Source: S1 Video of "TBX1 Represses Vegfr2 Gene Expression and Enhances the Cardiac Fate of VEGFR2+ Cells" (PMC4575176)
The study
The authors build a mouse embryonic stem cell line, mES-Tbx1TetOFF, with a Tbx1 cDNA at the Rosa26 locus that is switched on when tetracycline is removed. They use it to ask how TBX1 affects the differentiation of heart progenitor cells.

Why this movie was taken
It is part of the basic description of the cell line. It shows differentiated cells kept with tetracycline (+Tet), so the transgene is not induced; a companion movie shows cells without tetracycline. In the differentiation protocol, embryoid bodies are formed in hanging drops for 2 days, kept in suspension for 3 more days, then plated on gelatin. The movie is a single greyscale transmitted-light view with no fluorescent marker described. The day of filming, frame interval, magnification and scale are not stated, and there is no clock or scale bar in the frames seen.

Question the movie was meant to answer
Do cells of this line, differentiated without transgene induction, show any contractile activity, and if so, where in the field and with what pattern over time?

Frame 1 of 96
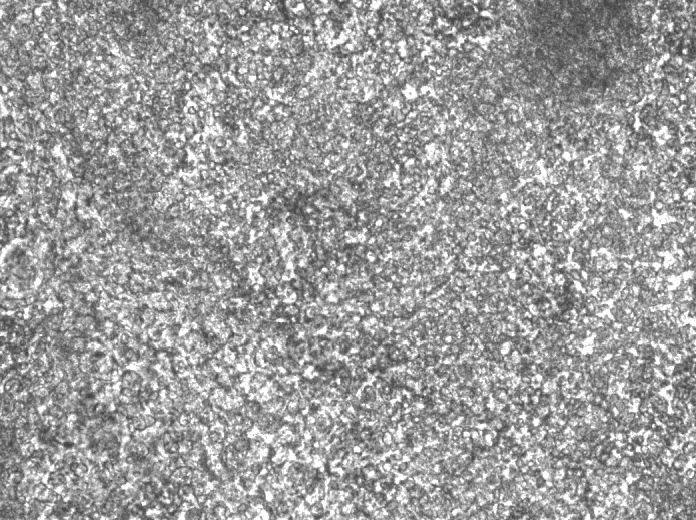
The culture is a crowded, probably multilayered outgrowth of differentiated mouse embryonic stem cells. Tightly packed, refractile cell bodies fill the field and hide most individual borders. The darker, denser patch at the upper edge is probably thicker tissue, perhaps the remains of a plated embryoid body, and a rounded, bright-rimmed structure at the left edge may be a small cyst or cell cluster.

Embryoid bodies normally yield a mixture of lineages. In other ES cell cultures, some mesodermal cells become cardiac progenitors and then immature cardiomyocytes. These depolarize spontaneously, and the calcium that enters and is released from internal stores lets myosin pull on actin in young sarcomeres. Gap junctions pass the excitation between neighbours, so a connected patch beats together and drags the non-muscle cells attached to it.

With tetracycline present, the Tbx1 transgene should be off, so the film tests whether this line can make working muscle without induced TBX1; any endogenous Tbx1 is not addressed.

A single unlabelled view shows neither which cells are cardiomyocytes nor whether any are contracting or relaxed. Contraction would appear as local, repeated displacement that returns to its starting position, unlike the slow one-way movement of migration or a shift of the whole field.

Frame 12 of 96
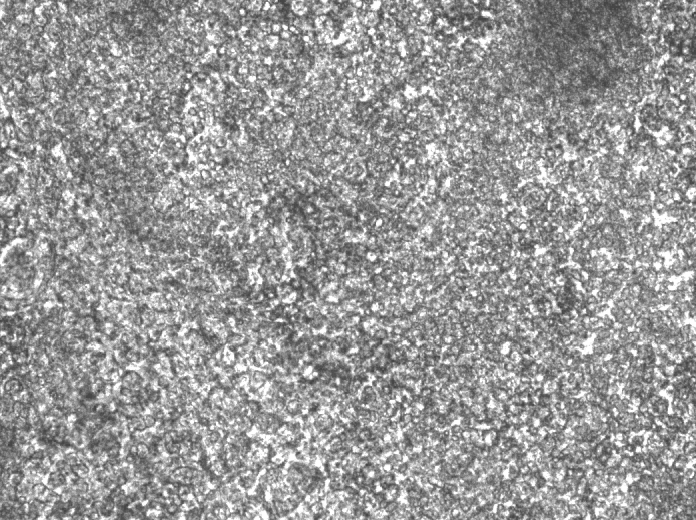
A patch of tissue on the left side of the outgrowth contracts three times, so this uninduced culture very probably contains working muscle. At frames 3, 7 and 11 its cells are pulled inward toward a common spot in the upper part of the patch, from above as well as from below and the side. They move fast enough to smear within a single exposure, most weakly at frame 7. The right half of the field and the dense upper patch stay sharp and in place, which rules out a stage shift or a refocus.

Between these beats, at frames 4 to 6, 8 to 10 and again at 12, the cells are back in their resting arrangement. Each twitch therefore starts and finishes within about two frame intervals; migration would not reverse like this. Underneath, a calcium rise probably drives actomyosin shortening across coupled immature cardiomyocytes, and calcium removal and elastic recoil restore the sheet. The movement fades gradually toward mid-field, so passive neighbours are probably dragged along and the active muscle may be smaller than the moving area.

The equal four-frame spacing suggests a pacemaker with a rhythm. Frame 11 catches the largest pull, but sampling a different moment of the beat could produce that difference too.

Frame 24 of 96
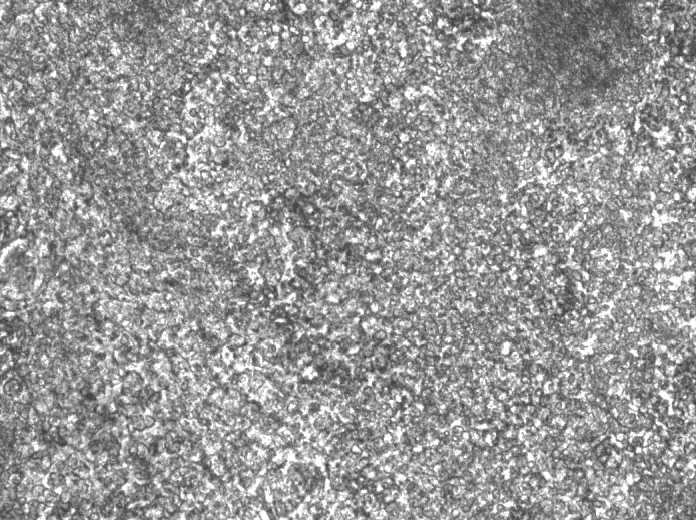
The patch contracts once more, weakly, and then falls quiet. At frame 15 its cells shift inward toward the same spot by a little under half the distance seen at frame 3, with almost no smearing, and they are back at rest at frame 16. This comes four frames after the previous beat, continuing the same spacing. The small excursion could be a weaker twitch, or a full one caught near its beginning or end.

From frame 16 to 24 no tissue in the patch moves, and the right side of the outgrowth stays still as before. Beats that would have been due near frames 19 and 23 on a four-frame rhythm are not seen. The pacemaker may have paused, or its excitation may have failed to spread through poorly coupled immature cardiomyocytes. Alternatively, the tissue may keep beating while each brief twitch falls between exposures. The frame interval is unknown, so no rate can be given.

Fine cell outlines change gradually over the whole field, in still tissue as much as in the patch, so that change is not evidence of shortening.

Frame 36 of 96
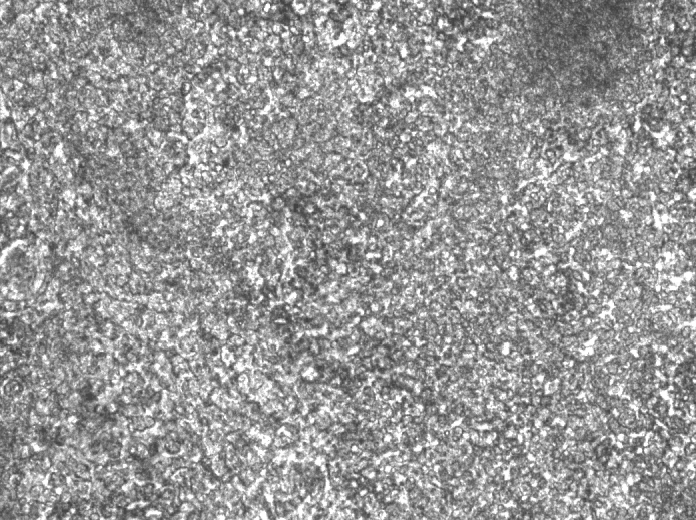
The patch rests through frame 32 and then twitches weakly at frame 33. Its cells shift inward toward the usual spot by about half the excursion of the film's first beat, with little smearing, and are back in place by frame 34, where they stay to frame 36. No other part of the outgrowth contracts.

The quiet stretch from frame 16 to 32 lasted seventeen frames, about four times the spacing of the earlier train of beats. Through it the cells show no recoil or creep, so the muscle probably completed its relaxation after the last beat, with calcium low and myosin largely disengaged. The return of activity shows that the contractile machinery was intact. The pause is better explained by excitation, either a pacemaker that stopped and restarted or beats that did not spread, unless brief beats went unsampled.

Fine texture varies slowly across the whole field, in the still right side too, so it is separate from this sudden, reversible and local shift.

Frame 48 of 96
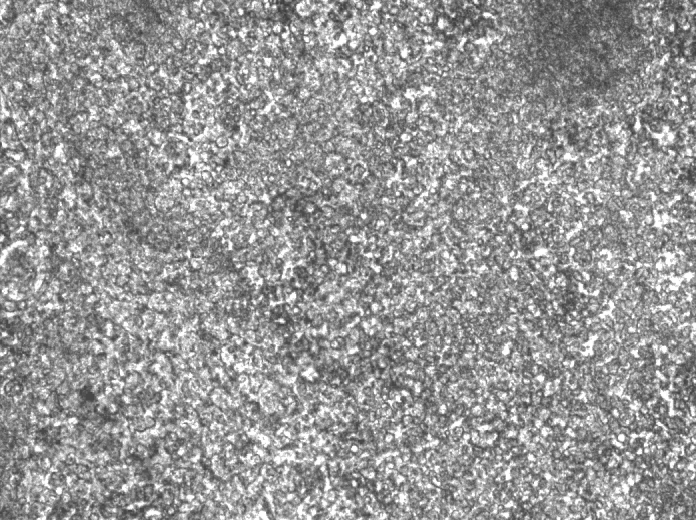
The patch contracts again in two consecutive frames, four frames after the weak twitch at 33, so the earlier four-frame spacing reappears. At frame 37 its cells are drawn inward with only slight smearing. At frame 38 they blur into streaks that fan across the left side, while the right half and the dense upper patch stay sharp. The cells are at rest by frame 39 and stay there to frame 48.

Frames 37 and 38 may be two phases of one contraction or two beats in quick succession. The repeated location and inward direction suggest that the same coupled muscle is being excited and is pulling on the same attachments. The boundary probably reflects where contractile cells, or their mechanical pull, run out.

Activity so far comes as short trains of beats about four frames apart, separated by a longer silence. That could reflect bursts of excitation followed by pauses, since recovery within a frame shows that relaxation is quick. It could also come from a steady beat drifting in and out of step with the camera, which this film cannot exclude.

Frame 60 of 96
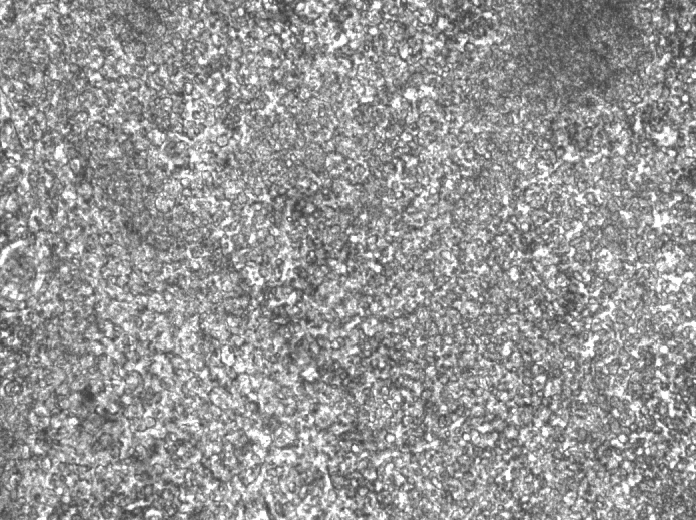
The same patch contracts once, at frame 54, after fifteen quiet frames. Its cells are at rest through frame 53. At frame 54 they smear into streaks and are drawn inward about as far as in the film's first beat, and by frame 55 they are back in their resting arrangement, where they stay to frame 60. The pull weakens toward the bright cluster at the patch's lower right border, while the right half of the outgrowth and the dense upper patch stay still.

This beat stands alone: no second beat follows four frames later, unlike the earlier trains. The pacemaker may therefore fire irregularly, or some impulses may fail to spread through the coupled cells. In clusters of mouse primary cardiomyocytes, coupling did not always make the beat intervals less variable (PMC8178324), so irregularity would not be unusual for connected immature muscle. A brief beat falling between exposures remains possible.

The complete return within one frame shows that calcium removal and elastic recoil are quick compared with the pauses.

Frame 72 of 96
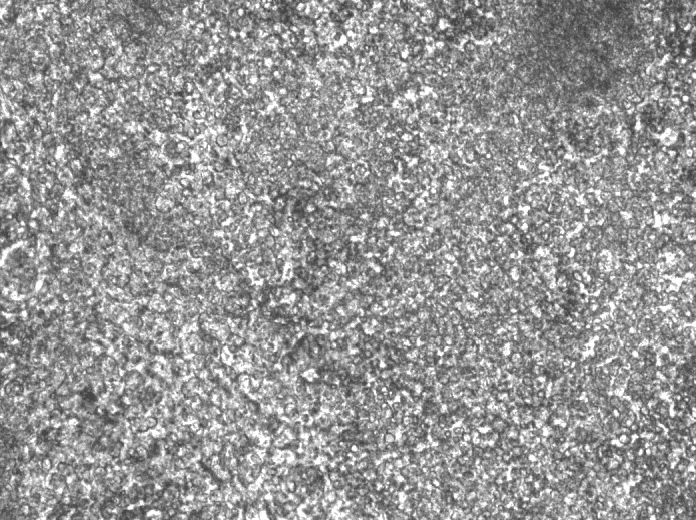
The patch shows no contraction in this interval. Its cells neither smear nor shift inward at any frame from 61 to 72, and the bright cluster at its lower right border, the right half of the outgrowth and the dense upper patch also stay in place. Even the weak twitches seen earlier would stand out against this stillness.

The tissue has now been quiet for eighteen frames since frame 55, the longest pause so far. The cells hold a constant resting position, so there is no sign of residual shortening or of slow recoil. Their fine texture changes only gradually, at a similar pace in the patch and in the still right half, which points to slow cell rearrangement or focus drift and away from muscle activity.

Because the tissue has recovered from every twitch so far, the limit on beating is probably excitation and not the contractile machinery. The pacemaker may be paused or its impulses may be failing to spread; beats too brief to be sampled also remain possible.

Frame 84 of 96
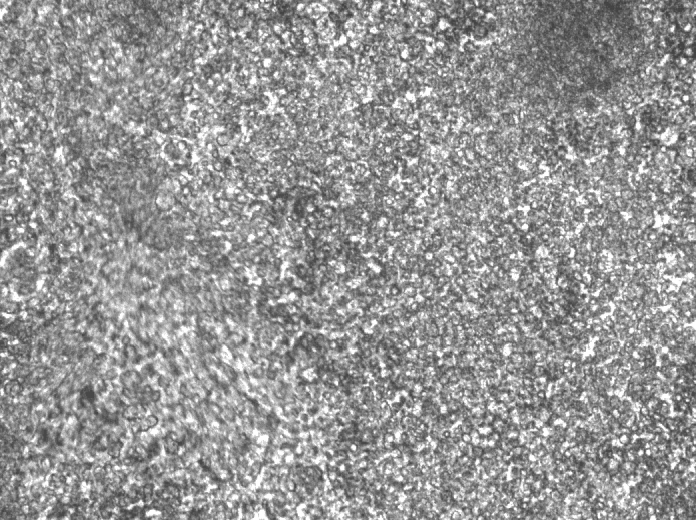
The patch resumes with its strongest contractions so far. It rests until frame 75, ending a pause of twenty-one frames. Its cells then smear heavily at frame 76 and are pulled furthest inward at frame 77, nearly three times as far as in the film's first beat. They are still partly displaced at 78, almost back at 79, and at rest from 80 to 83. They contract strongly again at frame 84. The right half of the outgrowth stays still throughout.

The cells below and to the right move up toward a small darker spot in the upper part of the patch, and those above it move down, so the sheet shortens toward this point. That makes it the mechanical focus, perhaps where the muscle is densest or best anchored; it need not be where excitation starts.

Frames 76 to 78 may show one prolonged contraction or several beats in close succession. In cardiac muscle generally, a pause can strengthen the next beat because more calcium is available for release, and that could contribute here. The strong pull at 84, after a short rest, shows that a long pause is not required, and the moment of exposure also affects the apparent strength.

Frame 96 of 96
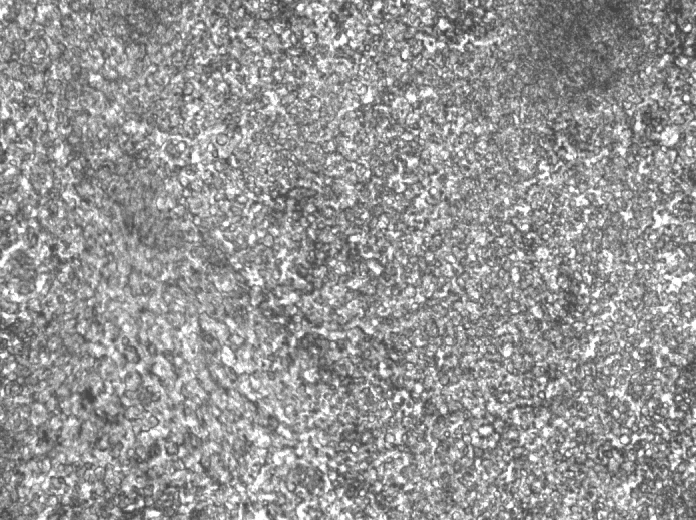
The same patch contracts twice more, so its muscle remains excitable to the end of the film. Its cells are almost back in place at frame 85 and rest from 86 to 88. They twitch weakly at frame 89, drawn inward by roughly two thirds of the first beat's excursion, and rest again from 90 to 95. At frame 96 they smear into streaks around the same darker spot, although their average shift is small. The right half of the outgrowth and the dense upper patch stay still. The blur with little net shift suggests that frame 96 caught a twitch near its beginning or end; the film ends before recovery can be seen.

Since the strong beat at 84 the contractions come five and seven frames apart, so the tissue is active again after its long pause but not on an exact four-frame rhythm. Intermittent excitation, from irregular pacemaking or failed spread between immature cardiomyocytes, is probable, though a faster rhythm with unsampled beats is not excluded.

The uninduced culture therefore shows recurrent contraction confined to one patch, very probably cardiac-like muscle. Induced TBX1 seems unnecessary for this activity, but its effect requires comparison with the companion culture.

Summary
The outgrowth of uninduced, differentiated ES cells contains one contractile domain within a larger, mechanically quiet tissue. Cells across the left side are drawn inward toward a common spot at frames 3, 7, 11, 15, 33, 37 to 38, 54, 76 to 78, 84, 89 and 96. They are usually back at rest one frame later; recovery from the last beat is not filmed. The pull is weak at 15 and 33 and strongest at 77 and 84. The right half and the dense upper patch stay still, so muscle within the patch, rather than stage movement, is very probably pulling on its neighbours.

In cardiomyocytes generally, depolarization raises calcium, myosin shortens the cell, and calcium removal with elastic recoil restores it. Gap junctions let connected cells beat together, which would explain the repeated involvement of the same area. Beats come four frames apart at the start, then singly or in small groups separated by quiet stretches of 15 to 21 frames. Excitation is probably intermittent, although most twitches occupy only one frame and others could have gone unseen. Contractility persists to the end. The frame interval is unknown, so these gaps give no beat rate.

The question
Yes: cells differentiated with tetracycline show recurrent contractile activity, confined to a patch spanning the left side of the field and fading toward its middle. The movie answers presence and location clearly: at the frames listed above the patch moves while the rest stays still, and frames 16 to 32, 39 to 53 and 55 to 75 show it at rest.

It answers the temporal pattern only partly. The visible twitches are brief and occur in irregular groups: four equally spaced beats (3, 7, 11, 15), a pause, 33 and 37 to 38, single activity at 54, the longest pause, then 76 to 78, 84, 89 and 96. A steady rhythm sampled too sparsely could look similar. Cardiac identity is likely, not shown.

Induced TBX1 seems unnecessary for contraction here. The companion movie without tetracycline also shows brief local contractions, in a narrow strip of tissue at frames 7, 20, 57 and 64, so induction does not abolish beating either. In other work TBX1 restrains cardiomyocyte differentiation and represses Mef2c (PMC6176997), but one field per condition cannot show whether induction changes how much muscle forms or how often it beats.

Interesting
1. In the clear beats the cells converge on a small darker spot in the upper part of the patch, moving down from above it and up from below. This is the mechanical focus, such as an anchorage or the densest muscle; it need not be the pacemaker. The geometry is fairly certain, its cause uncertain. Calcium imaging followed by cardiac troponin T staining would separate force centre from excitation origin.

2. Four-frame spacing recurs (3, 7, 11, 15, then 33 and 37) but is interrupted by long silences and is absent later. Bursts of pacemaking or failed spread between poorly coupled cells could explain this, and so could a regular beat slipping in and out of step with the camera. Confidence is low. Fast voltage or calcium imaging, with electrical pacing and gap-junction block, would distinguish them.

3. Fine cell texture changes steadily through the film, at a similar pace in the beating patch and the still right half, while larger landmarks persist. Slow cell rearrangement is possible, which would imply frames spaced far apart relative to a beat and would favour missed beats; focus drift is also possible. Confidence is low. Timestamped imaging with labelled nuclei and focus control would decide.

